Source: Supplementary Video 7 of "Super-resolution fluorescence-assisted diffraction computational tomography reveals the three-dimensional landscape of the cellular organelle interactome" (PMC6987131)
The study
The authors build a microscope that combines label-free 3D optical diffraction tomography (ODT), which maps refractive index, with 2D fluorescence Hessian structured illumination microscopy (SIM). They use it to film organelles in living cultured cells.

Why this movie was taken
It is one of a series in which one fluorescent organelle marker at a time is compared with the label-free image. A live COS-7 cell expresses lamin A-EGFP, which targets the nuclear lamina. Left: lamin A-EGFP by SIM (grey). Middle: ODT of the same field; brighter means higher refractive index (bar: Δn -0.013 to 0.027). Right: overlay, with the EGFP signal apparently in red. ODT takes 1.22 s and SIM 0.27 s, followed by a 3.51 s wait, so about 5 s per cycle. The printed clock (read as min:s) starts at 00:00 and shows 04:05 in the last frame. The movie opens on a wide view (scale bar 5 µm) and ends on an enlarged view (1 µm); whether the clock restarts between them is not known.

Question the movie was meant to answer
How does the lamin A-EGFP signal relate in position to structures in the label-free image, over time?

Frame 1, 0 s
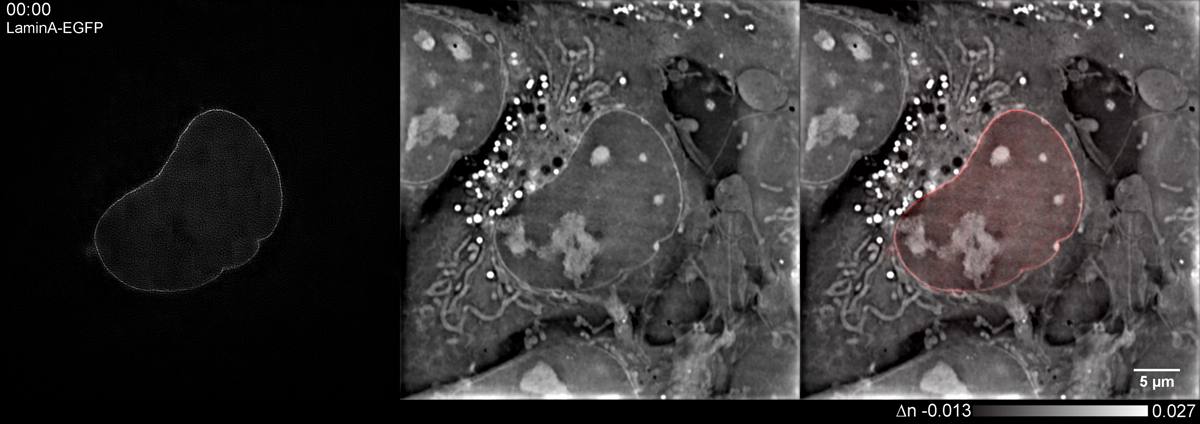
This COS-7 nucleus is in interphase, with an intact lamina and assembled nucleoli. Lamin A is an intermediate-filament protein that polymerises beneath the inner nuclear membrane; from other work, this meshwork stiffens the nucleus, anchors chromatin and disassembles at mitosis. Here lamin A-EGFP forms a closed, thin rim that coincides with a fine line of raised refractive index, probably the combined mass of envelope, lamina and attached chromatin. Neighbouring nuclei without visible EGFP show a similar line, so overexpressed label is not needed to produce it. The weaker interior signal could be nucleoplasmic lamin A or out-of-focus lamina above and below.

Within the nucleus, dense irregular bodies are most likely nucleoli, rich in protein and RNA, standing out from more dilute nucleoplasm. The envelope is smooth but for a broad concavity on one side and two neighbouring indentations on the opposite, convex side; a small dense body sits at the deeper one. Very dense round bodies, probably lipid droplets (bodies of this look take up LipidSpot in the same study's lipid film), crowd the concavity along with low-index vacuoles, while thread-like mitochondria extend beyond the nuclear pole.

The experiment asks whether lamina and index boundary stay together over minutes as the nucleus shifts or deforms and organelles move against it. One frame shows their registration, not yet any movement.

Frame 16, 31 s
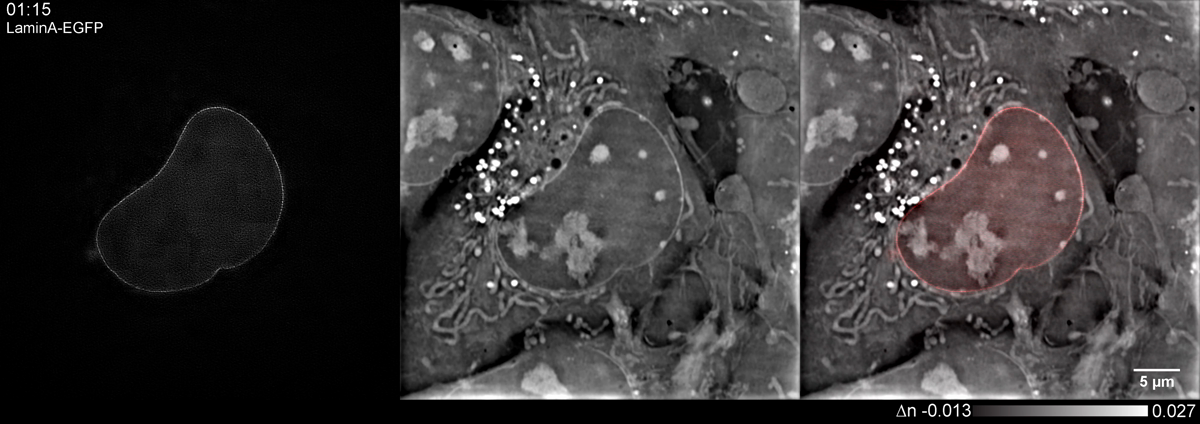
Over 75 s on the printed clock, the nucleus smooths one of two neighbouring indentations on its convex side and begins to turn within its cell. The deeper fold still pinches in at 00:45, about 0.4 µm deep, and is nearly gone by 00:55 to 01:00; meanwhile its neighbour deepens from about 0.2 to 0.3 µm. The lamin A-EGFP rim and refractive-index line flatten together, so their registration survives a real shape change. A small dense body at the fold stays against the rim and moves outward with it by roughly half a micrometre beyond what the turning explains; whether it is chromatin, a nucleolar body or cytoplasmic is unclear.

The nucleoli keep their spacing but rotate together by about 2° in the plane, so the local unfolding is superimposed on a small rotation of the whole nucleus. Probably cytoskeletal forces turn it, and a local cytoskeletal or organelle load eased so that the elastic lamina straightened, although slight tilting through the focal plane could contribute.

In the concavity, the probable lipid droplets regroup, several gathering against the envelope, and mitochondria rearrange near the pole. Motor transport along microtubules is likely, yet the adjacent lamina barely deforms.

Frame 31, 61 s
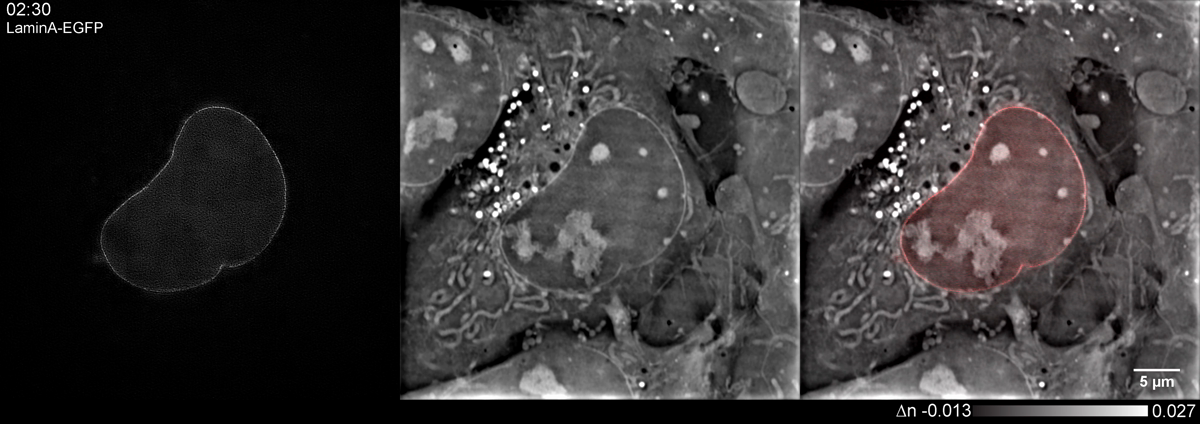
The nucleus keeps turning and is still being reshaped locally: by 02:15 its nucleoli have rotated together by between 4° and 5° since the start, and the indentation that remained after its neighbour smoothed deepens slightly, to nearly 0.4 µm, into a sharper cleft between 01:15 and 02:30. The cleft does not travel with the nucleus. Nuclear material at that place is carried about a micrometre by the rotation, whereas the cleft shifts by only a few tenths. A fold that stays put while the envelope slides past is probably held by something outside the nucleus; in fibroblasts, nuclei slide past slender obstacles through local folds of this sort (PMC9376816).

On the opposite side the broad concavity also bends more steeply, from about 01:55, where a vacuole and later a small dense body lie close to the envelope. So the nuclear outline is not simply relaxing, as the earlier smoothing might have suggested. Contact alone does not show that organelles push, and slight tilt could contribute.

Lamin A-EGFP and the refractive-index boundary follow both bends together. The nucleoli retain their shapes and spacing while the nucleus drifts about 0.3 µm away from the droplet-rich cytoplasm. Many probable lipid droplets that were gathered near the lower lobe loosen away from the envelope, so their contact with the lamina is transient.

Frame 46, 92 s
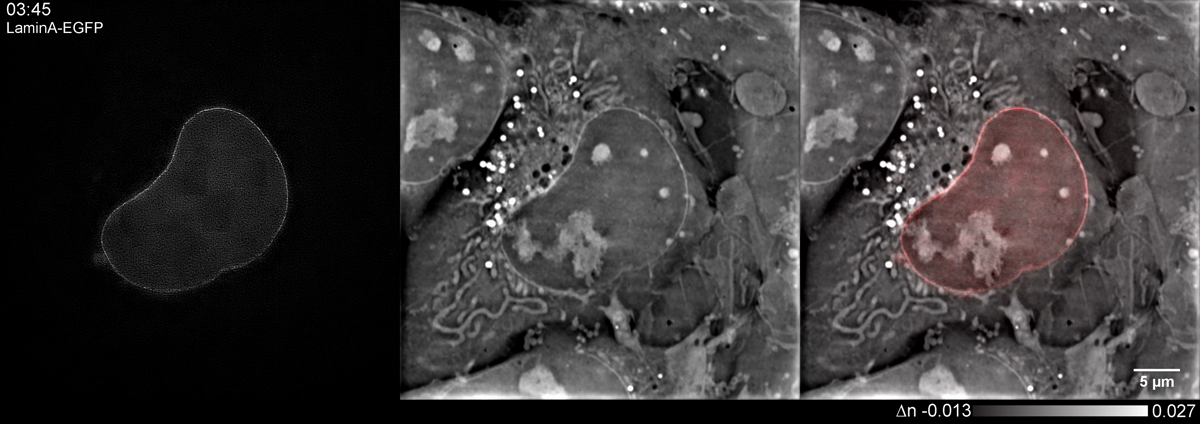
The nucleus releases the cleft that had been deepening on its convex side. The cleft stays sharp until 03:20, shallows abruptly by 03:30 and is almost gone at 03:45, so a fold that built up over more than a minute opens within tens of seconds. That asymmetry suggests a slowly applied load that let go, with the elastic lamina and cytoskeleton restoring the contour. The load itself is not visible, and a slight tilt could mimic part of the change.

On the opposite side, a small kink in the concavity evens out over the same period, leaving a smooth, still pronounced bend. Vacuoles and dense bodies collect along that stretch of envelope, while some probable lipid droplets regroup beside the lower lobe, probably by motor transport.

Lamin A-EGFP and the refractive-index line flatten together, and the nucleoli barely change. A faint EGFP patch outside the lower lobe does not belong to the rim; its identity is unclear.

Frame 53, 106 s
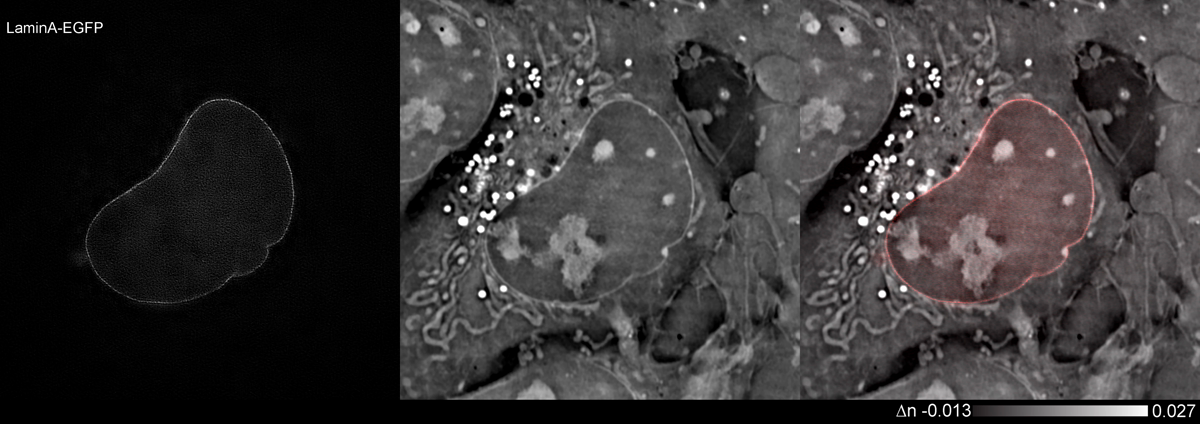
The nucleus holds its relaxed shape from 03:45 to the last clock time, 04:05. The released cleft does not re-form, leaving only a shallow dent, and the nucleoli and long mitochondria near the lower lobe barely change. Some probable lipid droplets shift position, so cytoplasmic traffic continues beside a quiet nucleus.

The cell does not then fold its nucleus anew. The printed clock disappears, and the cleft with its small dense body, the droplets and the mitochondria all jump together to the arrangement seen at 00:20. From there that one picture is frozen while it is magnified, so the nucleus's apparent growth is not swelling.

Lamin A-EGFP still traces the refractive-index boundary into the notch. The faint EGFP patch outside the lower lobe appears in both states, so it is probably a lasting feature rather than newly shed lamina, though its identity remains unknown.

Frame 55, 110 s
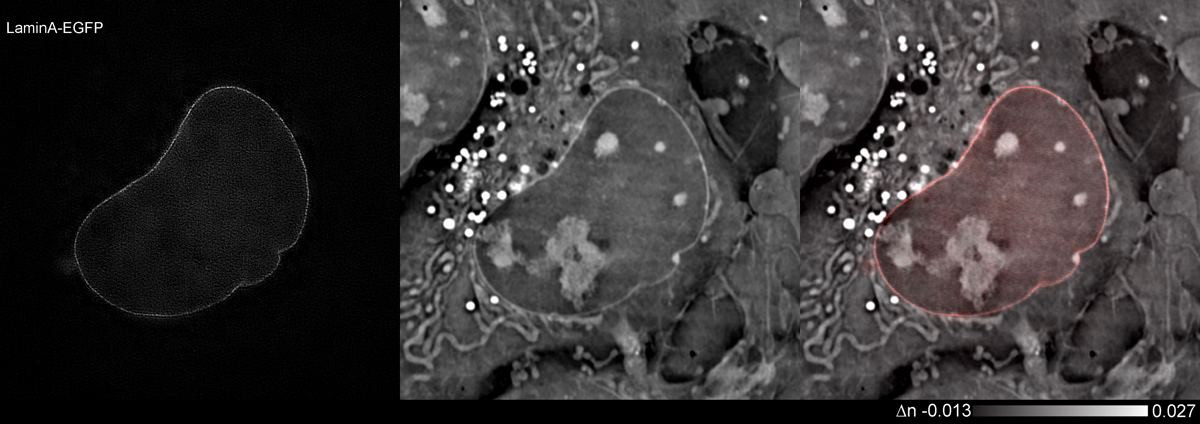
The nucleus does nothing new here. Lamina, notch, nucleoli, droplets and mitochondria all keep the same relative positions while the still picture enlarges, so the apparent growth is not swelling and no time passes for the cell.

The closer view does sharpen the spatial comparison. Lamin A-EGFP follows the refractive-index line around both lobes and into the notch, where the small dense body sits directly on the rim. Just outside the convex side, an elongated body, possibly a mitochondrion, lies along the envelope without a matching EGFP line, so the label picks out the nuclear boundary rather than any dense structure beside it.

Within the nucleus, the weak EGFP signal is about a quarter lower over the nucleoli than in the nucleoplasm around them. This favours a nucleoplasmic lamin A pool partly excluded from nucleoli, since out-of-focus lamina alone should not outline them. Such a mobile interior pool of A-type lamins is known from other cells (PMC7939549). Out-of-focus lamina may still supply part of the interior signal.

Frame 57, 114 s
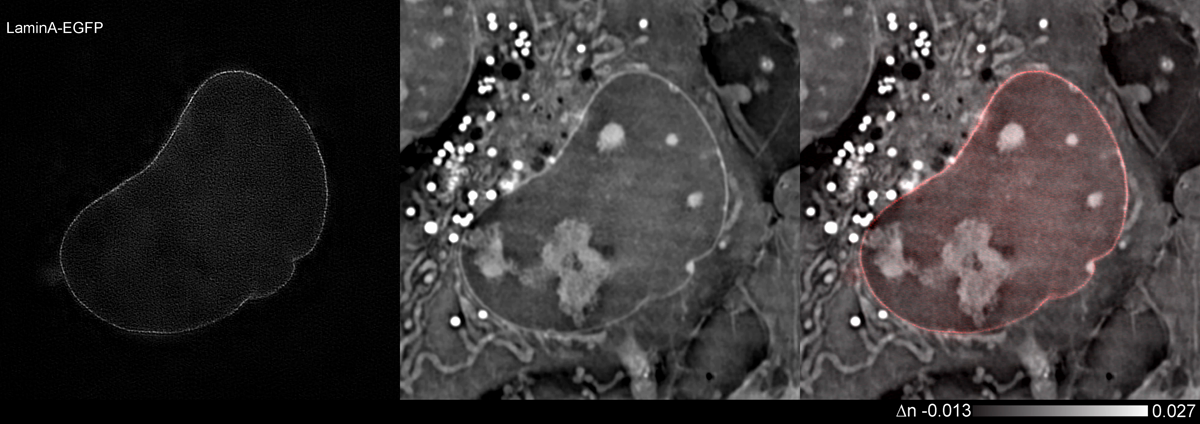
The nucleus and its surroundings remain at the same moment. Lamina, notch, nucleoli and the probable lipid droplets keep identical relative positions as the still view enlarges, so nothing here measures growth or transport.

The magnification does bring out the nucleus's internal organisation. The largest nucleolus is lobed and encloses a small region of lower refractive index. This could be a nucleolar cavity, a less dense interior pocket described in other cells, or nucleoplasm caught between lobes of one folded body. The nucleolus has no lamin A-EGFP rim, as expected for a condensate of protein and RNA without a membrane.

The small dense body still meets the lamina at the notch, while a second, smaller one lies just outside the envelope without a matching EGFP spot. High refractive index alone therefore does not identify lamina; the continuous boundary does.

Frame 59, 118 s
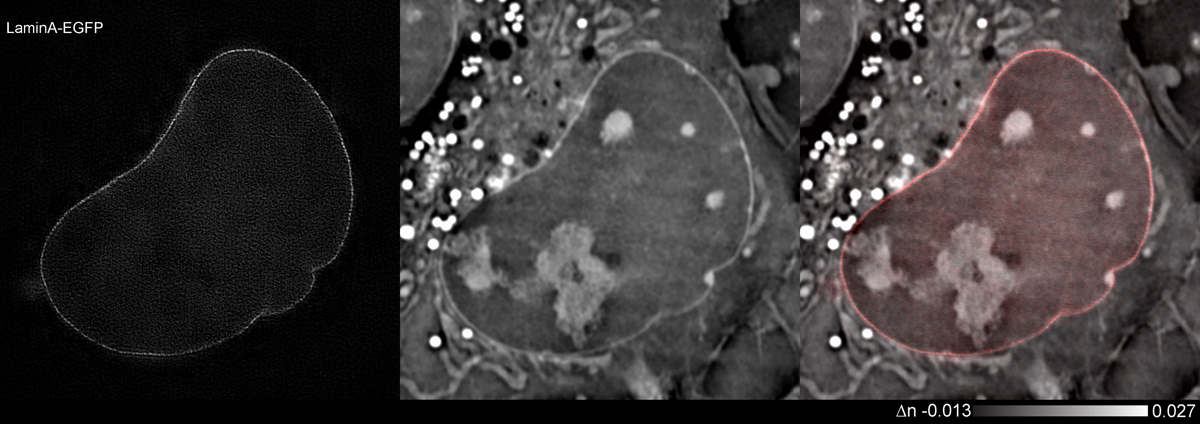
The cell is still held at one moment: lamina, nucleoli, droplets and mitochondria enlarge together, so the nucleus is neither swelling nor being reshaped.

The closer view shows that the nuclear boundary is less uniform in refractive index than in lamin A-EGFP. The index line is distinct and slightly beaded along the convex side, but hard to follow where the lower lobe meets the droplet-rich cytoplasm, whereas the EGFP rim continues through that stretch. Lamina is therefore present even where the label-free line fades. The beads could be patches of attached chromatin or dense material against the envelope. The fading probably reflects optical halos from the very dense droplets, or a locally tilted envelope, rather than a gap in the lamina.

In the lower lobe, the smaller irregular nucleolus lies close beneath the lamina. In other cells, nucleolus-associated chromatin often contacts the nuclear periphery, but a still view cannot show whether this one is tethered.

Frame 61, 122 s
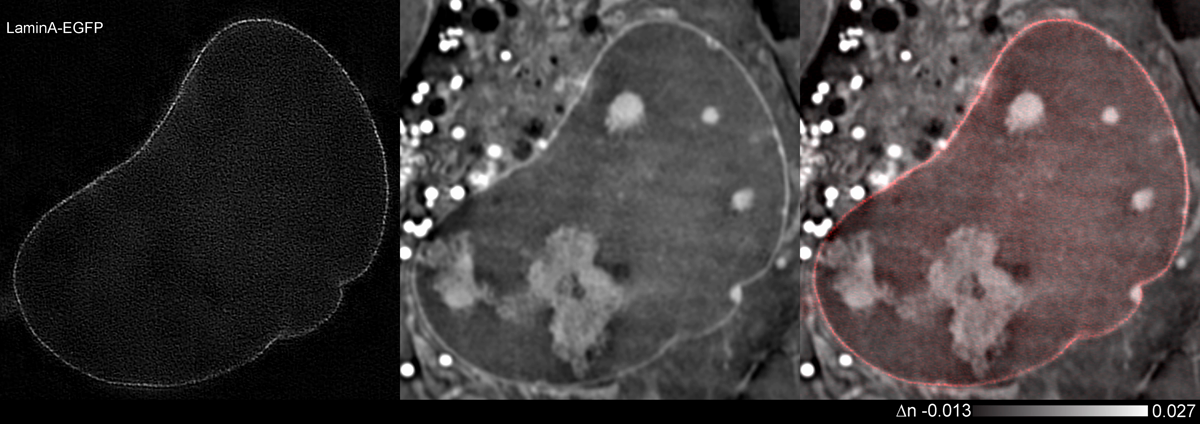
The nucleus is still at the same moment: lamina, notch, nucleoli and droplets enlarge in proportion, so there is neither growth nor movement to explain.

The closer view shows why the boundary line matters. On the convex side, the nucleoplasm and the adjacent organelle-poor cytoplasm have nearly the same refractive index, the nucleoplasm if anything slightly higher, so the nucleus stands out there mainly by its thin, denser envelope and lamina. In HeLa and RPE cells, nucleoplasm is somewhat less dense than cytoplasm, most of all beside the nucleus, despite its DNA (PMC7732746). The organelle-packed cytoplasm in the concavity here fits that, being much denser than the nucleoplasm, whereas the sparse convex side does not show such a difference.

Where the index line fades beside the clustered droplets, the nucleoplasm just inside also looks darker, while lamin A-EGFP continues unbroken. That joint darkening favours the earlier suggestion of an optical halo from the droplets over a real loss of envelope material, although locally dilute nucleoplasm cannot be excluded. Droplets and other dense material lie right against this stretch without denting the lamina.

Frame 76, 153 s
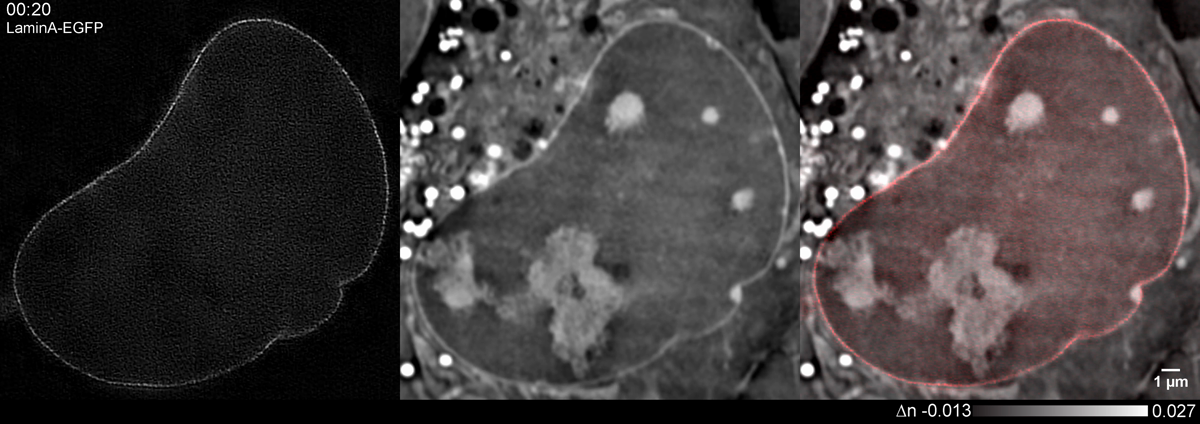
The cell is moving again: organelles rearrange beside the nucleus while its interior stays nearly still. The printed clock restarts at 00:00 and reaches 00:20, and each picture repeats the one with the same clock time in the wide view. The movie is therefore replaying the early period, magnified, and the long-held still view was 00:20.

Over these 20 s, several probable lipid droplets away from the nucleus shift by up to about a micrometre, probably by motor transport or cytoplasmic flow. One pale body becomes a bright droplet, and low-index vacuoles near the envelope fade, which suggests movement through the focal plane rather than a change in contents. Dense bodies touching the concavity hardly move, so they may be tethered or crowded there.

A slight bend in the envelope beside one of these bodies softens, and the lamin A-EGFP and refractive-index line shift together. The nucleoli turn by only about 0.2°, and both convex-side indentations persist.

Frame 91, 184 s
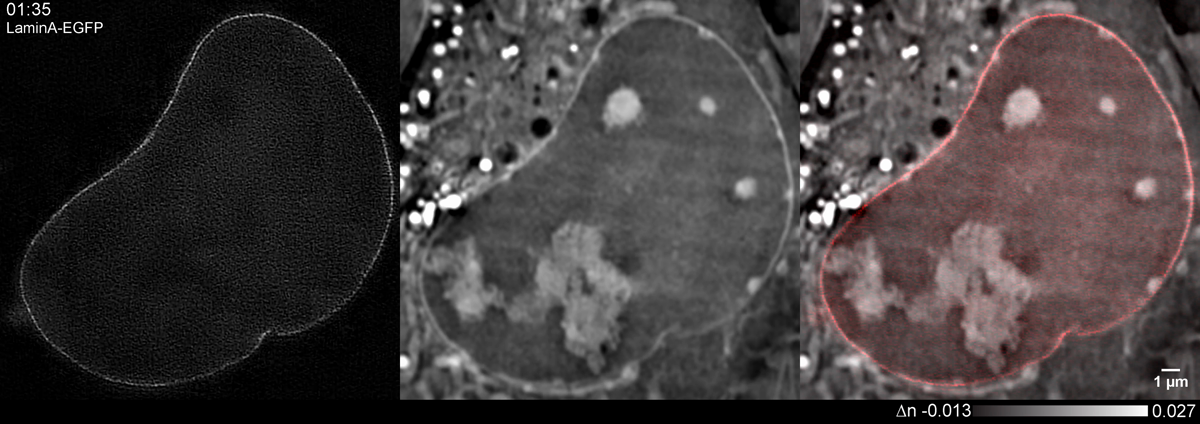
The nucleus turns by about 3.5° within its cell and releases its deeper fold quickly; the enlarged replay shows both better than before. The fold is still sharp at 00:45, if anything more pinched than at 00:20, and almost gone at 00:55. A release within about 10 s suits an elastic lamina springing back once a local load drops, although the load is not visible. The small dense body moves outward with the rim and lies on its inner side, which favours nuclear material, perhaps chromatin tied to the envelope, over a cytoplasmic organelle. The neighbouring notch then sharpens by 01:35.

The nucleoli move by unequal amounts, up to 0.7 µm, because they turn as one body: their mutual distances hardly change, and a dense bead on the opposite envelope turns with them. A filament just outside the lamina near the notch stays in place, so the nucleus rotates against its surroundings. Probably cytoskeletal forces drive this.

On the concave side, probable lipid droplets gather into a row against the lower lobe, while a low-index vacuole comes to rest on the envelope. A tiny inward kink appears nearby from 00:55 and persists, followed by both lamin A-EGFP and the index line. The pocket in the largest nucleolus keeps its size and shape.

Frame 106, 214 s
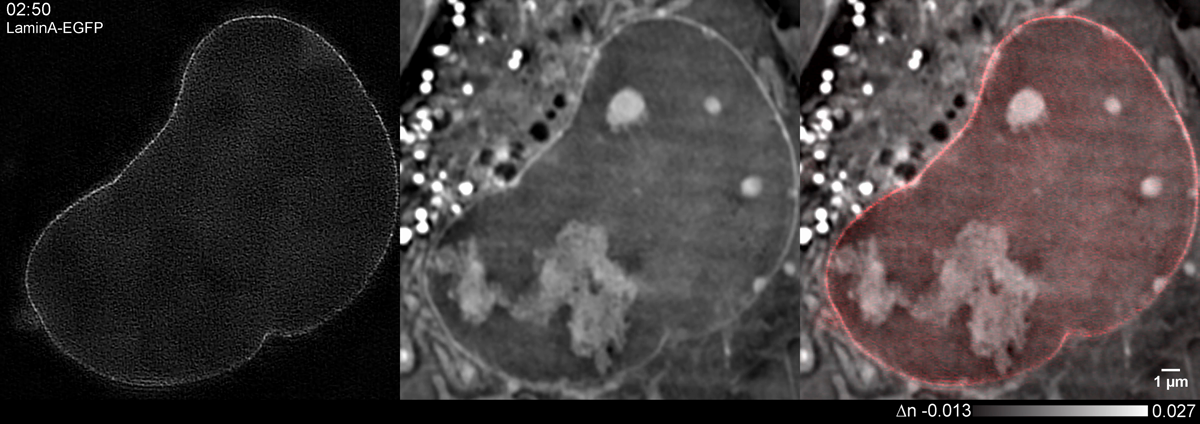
The nucleus bends more sharply on its concave side while the cytoplasm beside it is rearranged. The bend next to the low-index vacuoles steepens first, from about 01:55; a second, lower bend at the earlier kink becomes angular from about 02:40, where dense material and another vacuole lie against the lamina. Lamin A-EGFP and the index line turn together at both. Crowded organelles or cytoskeletal forces may press locally here, though the movie does not separate them.

The nucleus finishes turning by about 02:15, having rotated between 4° and 5° since the start. The opposite notch persists, deepening only from about 0.3 to 0.37 µm, and it stays near its place in the cytoplasm although the rotation has carried the nuclear contents there about a micrometre. The envelope therefore seems to slide through the fold, which favours a cause outside the nucleus.

The probable lipid droplets packed against the lower lobe loosen and spread outward, probably by motor transport. As they leave, the sharp dark patch just inside the envelope softens, which supports the halo explanation over dilute nucleoplasm. The nucleus drifts about 0.3 µm away from this cytoplasm, with the nucleolar arrangement preserved.

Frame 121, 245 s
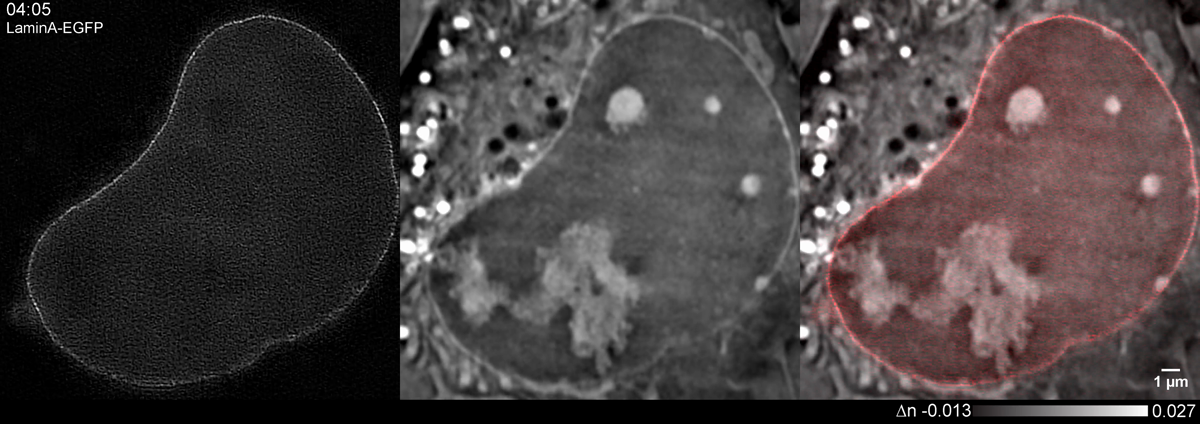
The nucleus relaxes on both sides at nearly the same time. Its notch is deepest, nearly 0.5 µm, at 03:15 to 03:20 and loses over a third of that depth by 03:25; the lower bend on the concave side is sharpest at 03:15 and eases over the following half minute. By 03:40 to 04:05 only a shallow dent and a smooth curve remain. That timing suggests a shared cause, probably eased cytoskeletal tension across the nucleus and elastic recoil of the lamina. The nucleoli keep their arrangement and the outline its area.

The concave bend opens while vacuoles and small dense bodies still lie against it, with dense material even spreading along the envelope. This weakens the earlier idea that organelle crowding alone made the bend. Probable lipid droplets keep shifting nearby, so traffic continues as the nucleus settles.

Lamin A-EGFP and the refractive-index line stay together wherever both can be followed. On the convex side between the dense body and the notch, however, the index line has faded almost to nothing by 04:05, while a weaker EGFP rim continues. No droplets lie there, so a halo cannot explain it; the envelope may have tilted. EGFP inside the nucleus and just outside the lower lobe has also risen since the start, probably from lamina out of focus, so some tilt or focal shift is likely. The dense body from the first fold remains just inside the rim, consistent with nuclear material.

